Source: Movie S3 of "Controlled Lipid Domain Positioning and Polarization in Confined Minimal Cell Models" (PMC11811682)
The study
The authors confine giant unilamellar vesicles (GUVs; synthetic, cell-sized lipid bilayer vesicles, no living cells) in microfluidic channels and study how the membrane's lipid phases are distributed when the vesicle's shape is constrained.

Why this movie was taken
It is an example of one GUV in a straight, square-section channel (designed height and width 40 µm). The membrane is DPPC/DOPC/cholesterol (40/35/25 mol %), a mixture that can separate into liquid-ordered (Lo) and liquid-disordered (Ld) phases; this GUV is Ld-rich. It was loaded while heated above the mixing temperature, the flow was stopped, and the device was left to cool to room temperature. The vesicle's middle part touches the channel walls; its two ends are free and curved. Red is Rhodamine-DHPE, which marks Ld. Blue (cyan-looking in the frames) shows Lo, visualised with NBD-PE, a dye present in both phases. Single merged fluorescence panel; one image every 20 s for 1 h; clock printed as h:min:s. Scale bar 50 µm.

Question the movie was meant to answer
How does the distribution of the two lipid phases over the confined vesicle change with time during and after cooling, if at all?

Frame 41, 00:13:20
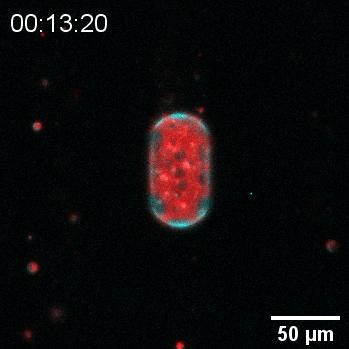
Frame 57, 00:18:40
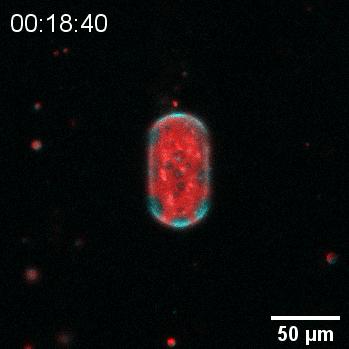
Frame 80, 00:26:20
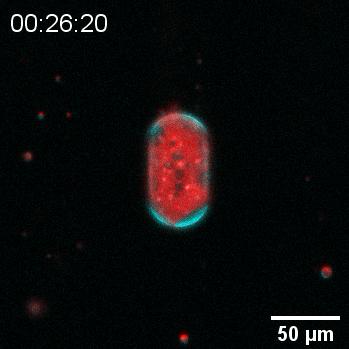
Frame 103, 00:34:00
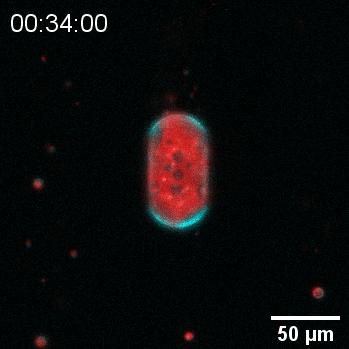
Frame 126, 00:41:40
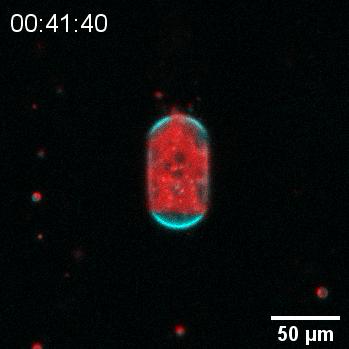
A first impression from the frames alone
Midline Lo spots stay caged for over 45 min while wall-side Lo domains travel to the caps. Seen: three or four midline spots of about 5-9 µm keep nearly the same arrangement from 13:20 to 1:00:00, with one fusion at 29:20-29:40, although some are separated by only a few µm. Domains beside the side walls move roughly 20 µm and disappear into a cap. Known: free domains of this size in a fluid bilayer should wander and merge. Inference: the flat face acts as a corral, through a thin lubricating film, patchy adhesion, a trapped water dimple with a curved rim, or bulge repulsion, whereas the channel corners leave freer membrane as transport lanes. The lane idea is not explained by the background.

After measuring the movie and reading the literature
Lipid patches stall where membrane presses the wall
In this one channel-confined vesicle, membrane patches in the middle of a wall-facing side barely move for 45 minutes while patches near the channel edges slide to the free ends; drag from the nearby wall would explain it but was not tested, and other vesicles show that middle patches can escape and edge patches can stall.

The cause proposed here was not tested: nobody measured the membrane-wall gap, and I could not compare undriven domains on free membrane. The pattern is also not universal.

What is seen in this vesicle is solid. After cooling, ordered domains on the free ends and along the channel edges gather at the caps. A few in the middle of the wall-facing side do not. The same arrangement can be followed from 13 minutes to the end, with one fusion near 29:30. Four well-tracked spots shift 0.8-4 um in 46 minutes. They merge and round up, so they are fluid domains rather than debris. Their long-lag diffusion coefficient, up to about 5e-4 um2/s (1e-3 for the pair that includes the fusion), is some hundred times below that calculated for free domains, which should wander about 30 um. With one tracker, 3 of 3 edge tracks are faster than all 9 face tracks, including at matched apparent size; flat and slanting kymograph bands agree.

The other vesicles limit the claim. In Movie S2, where the phases are swapped, face domains last the hour but drift 4-11 um and one enters a cap; 2 of 3 edge tracks are faster than the face, but one stalls, moving 1.7 um in 25 minutes. In the right vesicle of S1 face domains join an edge domain or slide to the wall, and are gone by 52 minutes. So a near-stationary group occurs in 1 of 3 straight-channel vesicles. Figure S4 shows face patches in about 5 of 16 chosen vesicles, and in two of them edge domains also remain.

The first reader's strict corral therefore fails as a general rule. Ordinary drag from the nearby wall would suffice: standard theory gives the measured mobility for an effective gap of about 1-10 nm. This is inference. A rim barrier or local pinning is still possible in this vesicle, since some tracks plateau and few domains sit between face and edge. Edge domains may be pulled rather than freer.

The paper already reports movement along edges, suggests a curvature gradient, and notes body domains left by kinetic trapping. Figure 2C shows the spots; Figures 3 and 4 analyse only the long axis. New here are the face mobility and the face-versus-edge contrast in one vesicle. The nearest outside paper opened, PMC6023006, covers the physics. This is a modest new case of a known kind. Interference microscopy of the gap with domain tracking would decide it.

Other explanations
1. Corral or energy barrier at the contact rim (dimple, curvature): about 15%. For: few domains between face and edge groups in S4 (0.16-1.3 per frame at 0.4-0.6 half-width after frame 27); plateau-like MSD. Against: in S1 right one midline domain joins an edge or corner domain (frames 90-92) and another moves about 12 um sideways to the wall (frames 138-150). 2. Patchy adhesion or pinning on the coating: about 12%. For: plateau in S4, a stalled S2 edge domain. Against: S2 face drift, fusion and rounding. 3. Bulge-mediated repulsion as sole cause: about 5%. For: gaps of a few um persist. Against: isolated F is also fixed; the paper argues bulging is limited. 4. Ordinary free mobility with no driving force: about 3%; contradicted in S4 by the 32 um simulated rms. 5. Debris or display artefact: about 1%. The remainder is mixtures.

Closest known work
PMC11811682 (opened, source): reports edge transport and residual body domains; lacks mobility and face-versus-edge comparison. Nearest outside paper opened: PMC6023006 (passages), a review of Evans-Sackmann drag near a support and of domain diffusion in free GUVs (Cicuta 2007, Stanich 2013 cited there, not opened); same physics, not micron-sized domains in a channel-confined GUV. PMC7474073 (passages): curvature-pinned domains on coated colloids, and says substrate drag can significantly affect coarsening (its ref. 31, not opened). PMC12499385 (passages): actin blocks coalescence on trapped GUVs; different cause. PMC3565373 (abstract only): theory of adhesion-induced segregation. Left as new: a measured face mobility and a face-versus-edge contrast in one vesicle.

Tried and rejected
Rejected: debris, stage drift, duplicated frames, and a strict universal corral (S1 right leaves). Also dropped: 'edge domains always move', because of the stalled S2 domain and edge domains left in Fig. S4. Unguided linking can mix domains with internal specks, so a check speeds are supporting evidence only; foreshortening makes edge diameters apparent. Seeded tracking: E unreliable, P, S, T noisy. Edge cross-correlation is coarse (0.25 um/min steps in S4), includes zero and reversed blocks, and is not relied on alone. The automatic S1-right track jumped to another object (frames 94, 98, 154), so the exit is read from images. Searches for trapped-coarsening and substrate-drag papers found nothing closer in open PMC.

